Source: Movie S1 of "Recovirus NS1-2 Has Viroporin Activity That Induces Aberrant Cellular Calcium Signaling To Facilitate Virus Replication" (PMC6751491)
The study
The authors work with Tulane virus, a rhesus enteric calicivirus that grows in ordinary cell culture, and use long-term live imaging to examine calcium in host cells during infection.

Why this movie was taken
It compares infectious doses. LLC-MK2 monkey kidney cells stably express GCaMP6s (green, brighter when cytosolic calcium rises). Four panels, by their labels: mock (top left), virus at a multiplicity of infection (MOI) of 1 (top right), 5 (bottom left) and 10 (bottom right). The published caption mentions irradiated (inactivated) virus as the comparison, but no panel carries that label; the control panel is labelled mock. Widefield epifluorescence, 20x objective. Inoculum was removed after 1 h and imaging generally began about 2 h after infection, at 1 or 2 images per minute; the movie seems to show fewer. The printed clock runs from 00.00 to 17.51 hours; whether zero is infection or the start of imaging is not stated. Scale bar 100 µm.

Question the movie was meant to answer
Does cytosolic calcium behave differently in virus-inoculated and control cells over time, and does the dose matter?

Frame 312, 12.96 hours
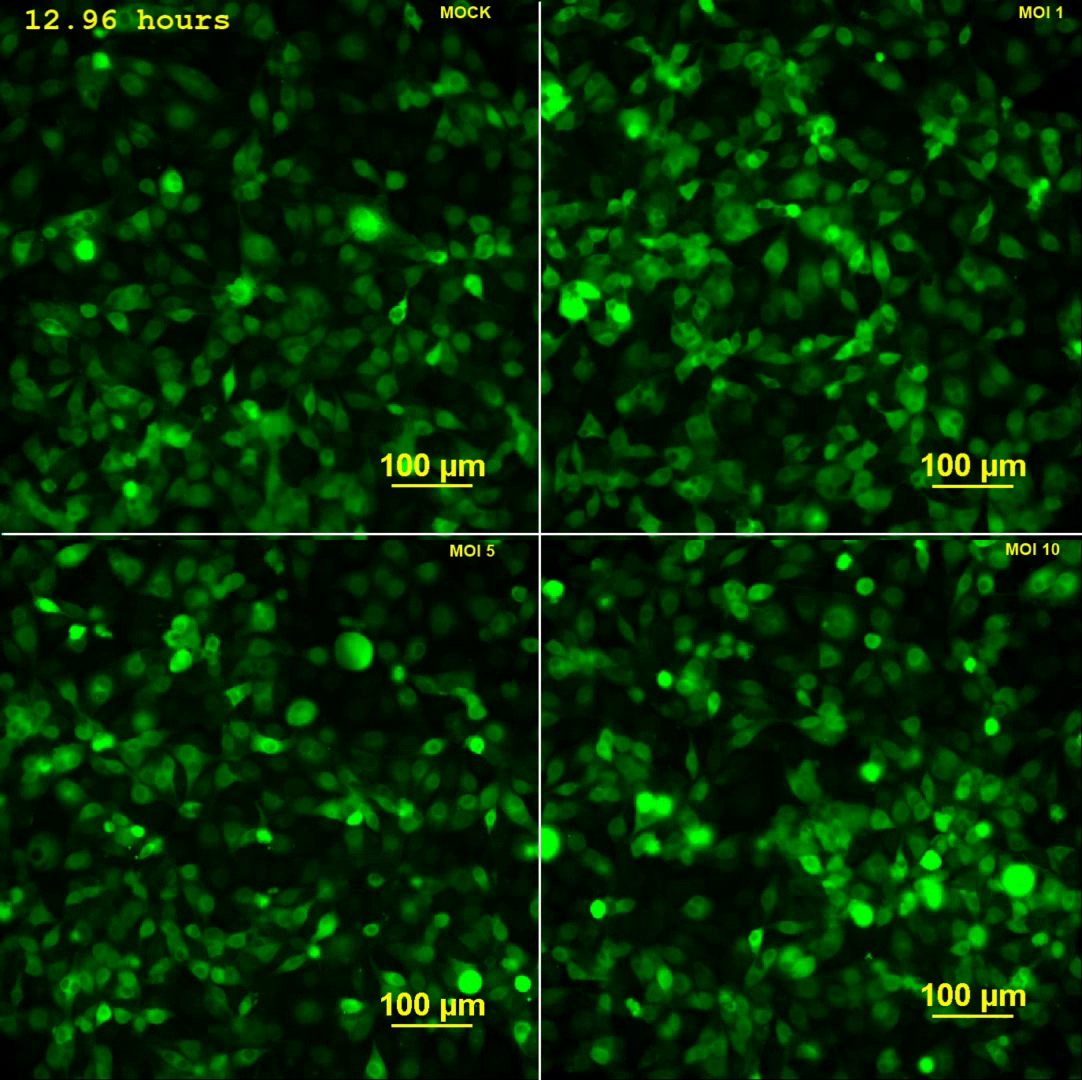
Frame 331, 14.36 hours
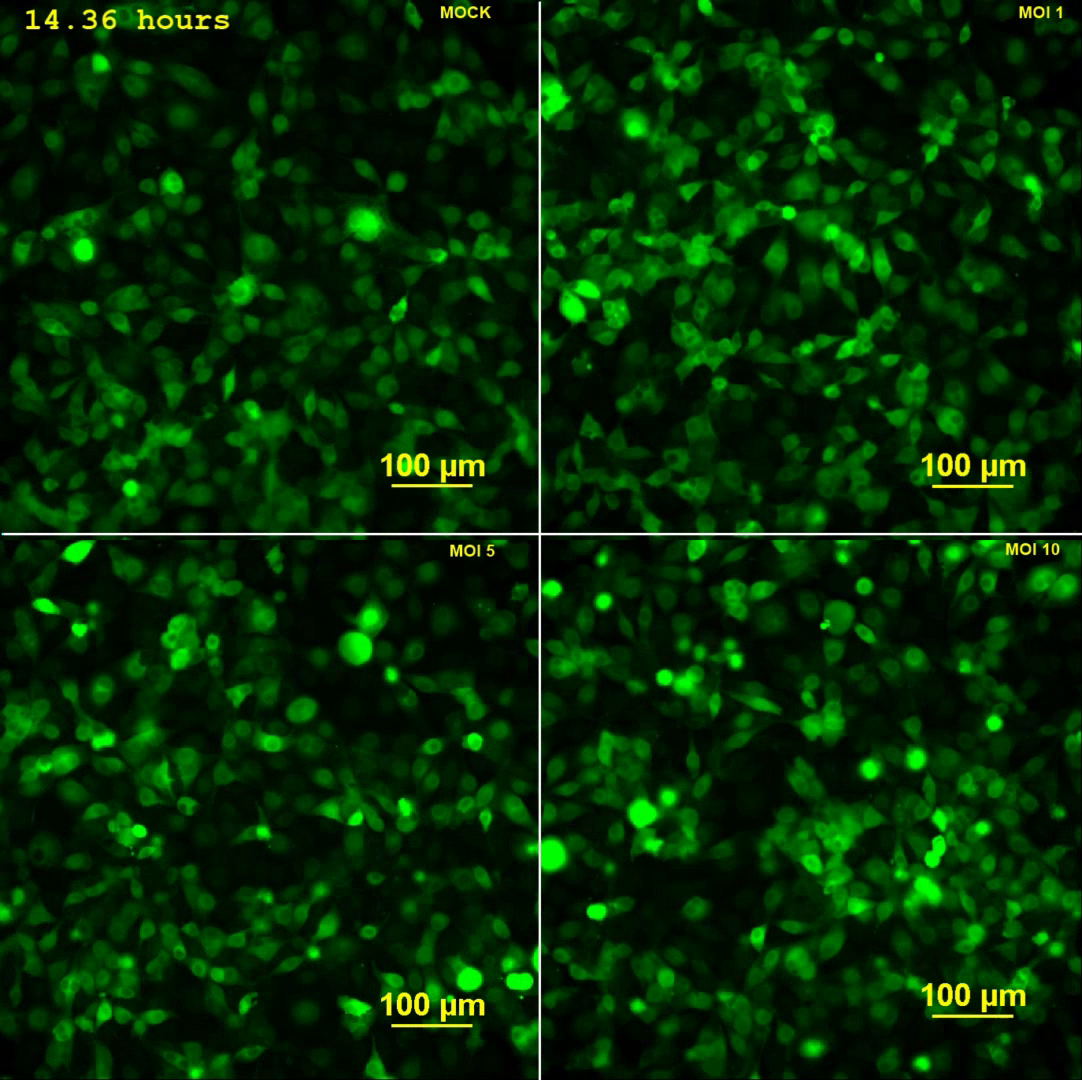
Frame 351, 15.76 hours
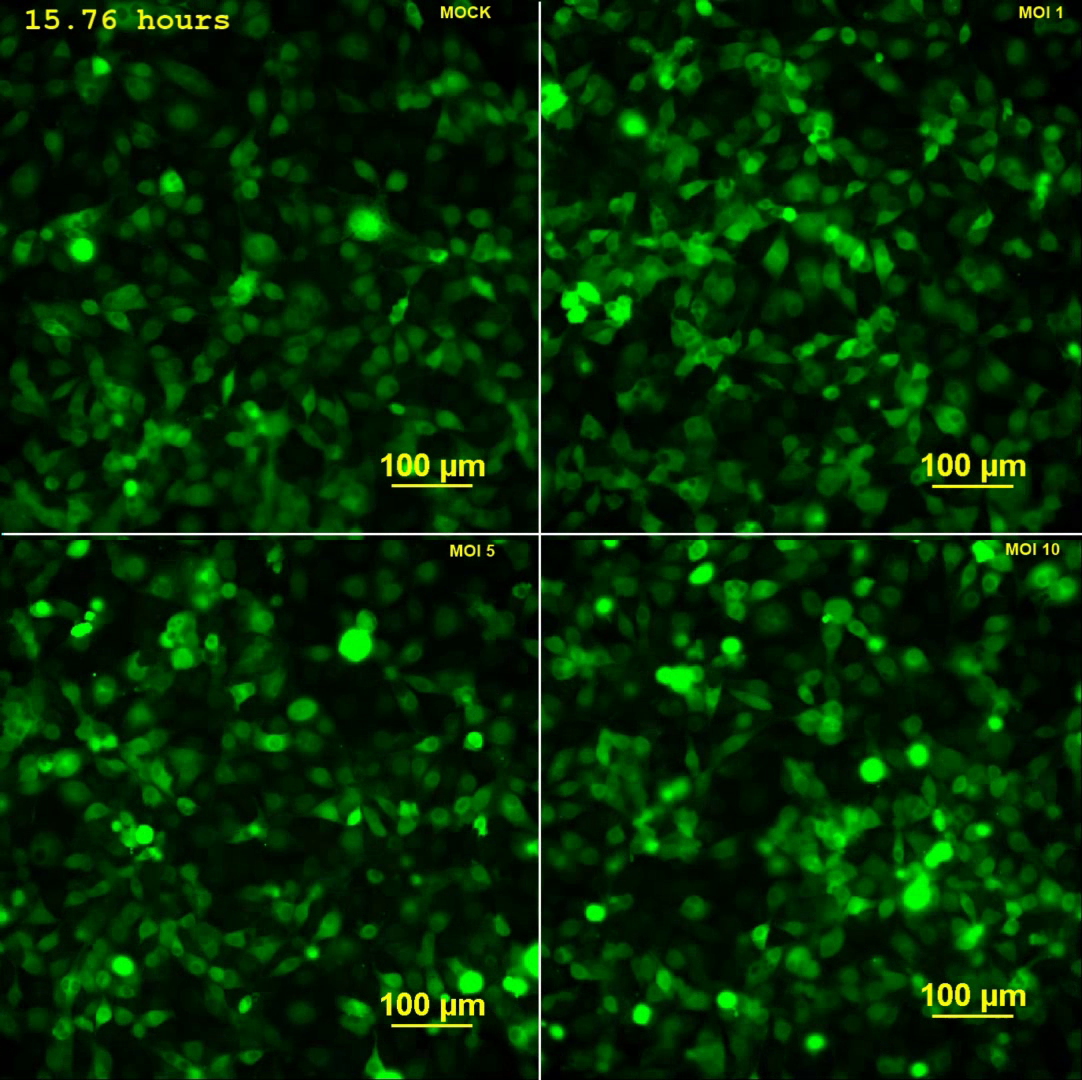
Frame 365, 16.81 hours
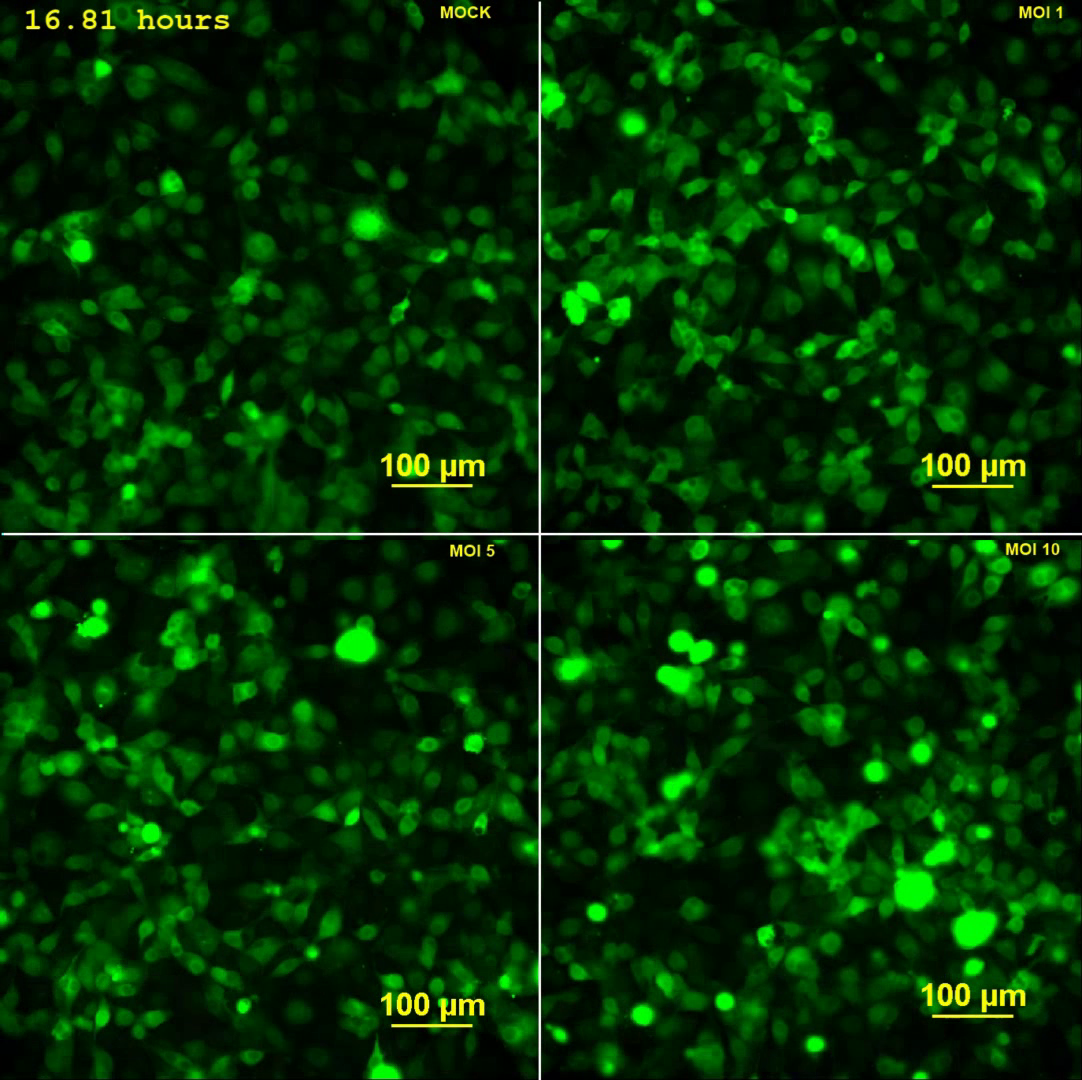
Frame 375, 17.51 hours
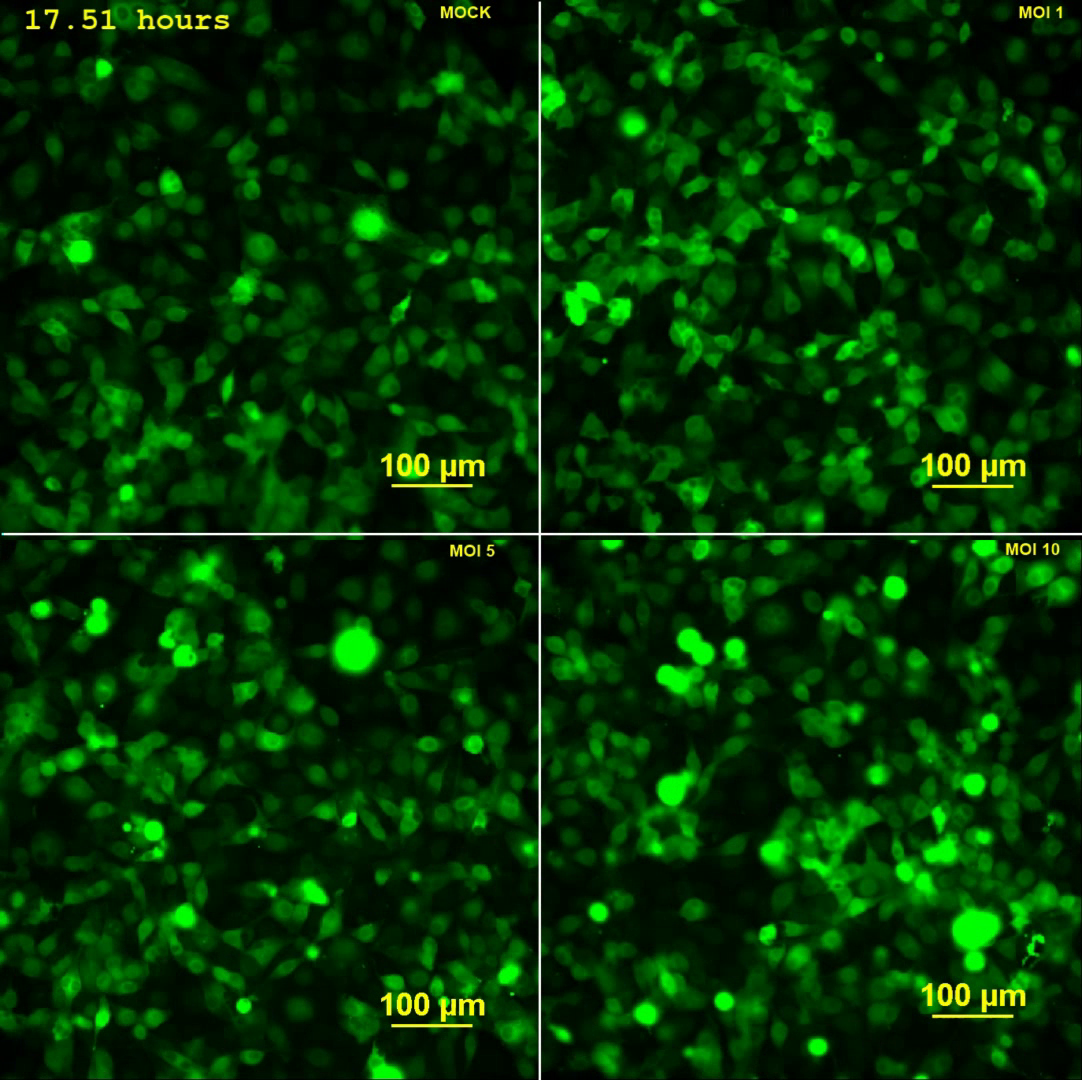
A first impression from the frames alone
Late responders appear next to earlier responders, suggesting local recruitment inside an otherwise scattered response. At MOI 10 a tight cluster turns intense at 15.06 hours, two rounded cells just above it brighten around 16.11, and another beside it by 17.16. In the patch, a cell touching a bright oval lights up by 14.01, a cell at the lower right becomes intense at 15.76, and two large bright bodies appear by 16.11. The notes describe scattered onset without waves, which is true early, but these sequences over tens of minutes to hours look contagious. Inference: possible causes are cell-to-cell spread, signals or virus released by damaged cells, a shared local dose, or descent from one infected mother. Crowding alone could also create clusters.

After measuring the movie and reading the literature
Late bright cells sit together; recruitment not shown
In Tulane virus-infected monkey cells, some neighbouring cells do turn brightly calcium-positive within about an hour of each other late in infection, but the order of onsets fits chance in this movie and in a second one, so recruitment of one cell by the next is not shown.

The tests that would identify a cause (antibody, gap-junction block, apyrase, lineage, minute-scale imaging) cannot be run on this movie, and some unpruned tests lean towards the first reader. Those come first.

Cells at the highest dose become intensely bright late, some side by side. The named sequences are there: a pair at 15.06 h, two rounded bodies above it at 16.11-16.46 h, another by 17.16 h, and a contact neighbour and two giant bodies in the patch. Onsets number 3, 4, 16 and 38 in mock, MOI 1, 5 and 10, and 1, 39 and 1 in mock, virus and BAPTA of Movie S3.

Is the order contagious? At a loose threshold, MOI 10 contact pairs were close in time more often than chance: 7 vs 2.9 under 30 um, p=0.018. Late subsets gave p=0.025-0.058. By eye, 7 of the 11 closest pairs were one rounded body moving, swelling or redetected; 4 were neighbouring cells. Without those duplicates the excess shrinks to 3 vs 1.6, p=0.21, or p=0.097 if one doubtful second cell is kept. Pruning favours the null, so two unpruned results carry more weight. At 30-62.5 um there is none: 5 vs 5.5 pairs. In Movie S3, twice as finely sampled, 39 onsets gave 3 close pairs against 4.2. Planted recruitment at probability 0.5 is found in 95-100% of runs, at 0.25 in 58-65%. Strong recruitment is therefore unlikely; weak contact-range recruitment is open. Nine vanishing bodies were followed by 1 nearby onset and preceded by 5.

The economical reading is asynchronous infection in a crowded field. Intervals of 20-60 min look too short for a new infection round, since virus rises only from 6-8 h (Fig. 1F; inference). An ADP relay is unlikely in this line, which makes no rotavirus waves and ignores ADP, though that is another virus.

One remainder: in the single field of Movie S2, 27 of 130 nuclei were Vpg-positive, with 7 pairs under 18 um against 1.9 expected, p=0.004. Shared dose, ancestry, clumping, or fragmented nuclei and red spill could explain it. The paper reports the dose-dependent rise; I found no spatial analysis in the passages or figures examined.

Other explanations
1. Shared dose, sister descent or adhesive clumps, giving contact pairs without order: 35% as a contributor alongside the main reading. For: S2 Vpg-positive pairs under 18 um 7 vs 1.9 expected, p=0.004, none in excess at 20-40 um; MOI 10 loose pruned pairs under 30 um 10 vs 4.8, p=0.015. Against: standard set 4 vs 2.0, p=0.13; the spatial test is liberal (7.5-20% false positives at other settings); S2 is one field, and fragmented nuclei or red spill can mimic pairs. Lineage untested.
2. Signal from responding or lysing cells: 8%. For: 4 of the 11 close pairs are neighbouring cells 0.35-1.75 h apart, and the unpruned contact excess. Against: S3 null; no onsets following 9 vanishings beyond those before; no ADP response in this line. Waves lasting minutes would be missed at 10-21 min.
3. Second-round virus spread: 6%, late minority only. For: rotavirus forms secondary colonies 2-4 h after cell death in MA104. Against: intervals too short; no S3 excess. No neutralising antibody control.
4. Optics or redetection alone: 10% for the apparent contact timing; excluded for the onsets themselves, which are dose-dependent and nearly absent in mock and BAPTA.

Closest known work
Nearest: PMC10790754 (passages opened). Rotavirus-infected MA104 cells send ADP/P2Y1 calcium waves to neighbours; LLC-MK2-GCaMP6s cells, the line used here, show no such waves with rotavirus and no ADP response. Same laboratory and reporter line, different virus.
PMC11854656 (passages opened): rotavirus secondary colonies around a dead primary cell, visible 2-4 h after death. Same idea of local spread; different virus and cells, slower.
PMC12172428 (passages opened): Tulane virus and BTP2; no neighbour analysis in the passages read.
PMC11740935, PMC7891116 (search openings only): rotavirus intercellular signalling.
Left as new: no recruitment result. Only an unpublished, one-field hint of Vpg-positive contact pairs.

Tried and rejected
First detector (15 px history filter) found only 19 MOI 10 events and missed named cells; replaced. Loose-threshold spatial p=0.002-0.003 was computed before removing repeat detections and is not used. Strict-threshold tests null, few events. Placebo with cells bright from the start: mean rank 0.50-0.58, no effect. Vanishing-body test negative but small. Unpruned annulus and keep-the-second-cell variants run at review. Could not be run: lineage (no nuclear label, 21 min spacing), minute-scale waves, antibody, gap-junction or apyrase blocks. Movies S4-S6 not opened (transfection or another cell type). Search for sister-cell effects gave nothing relevant.

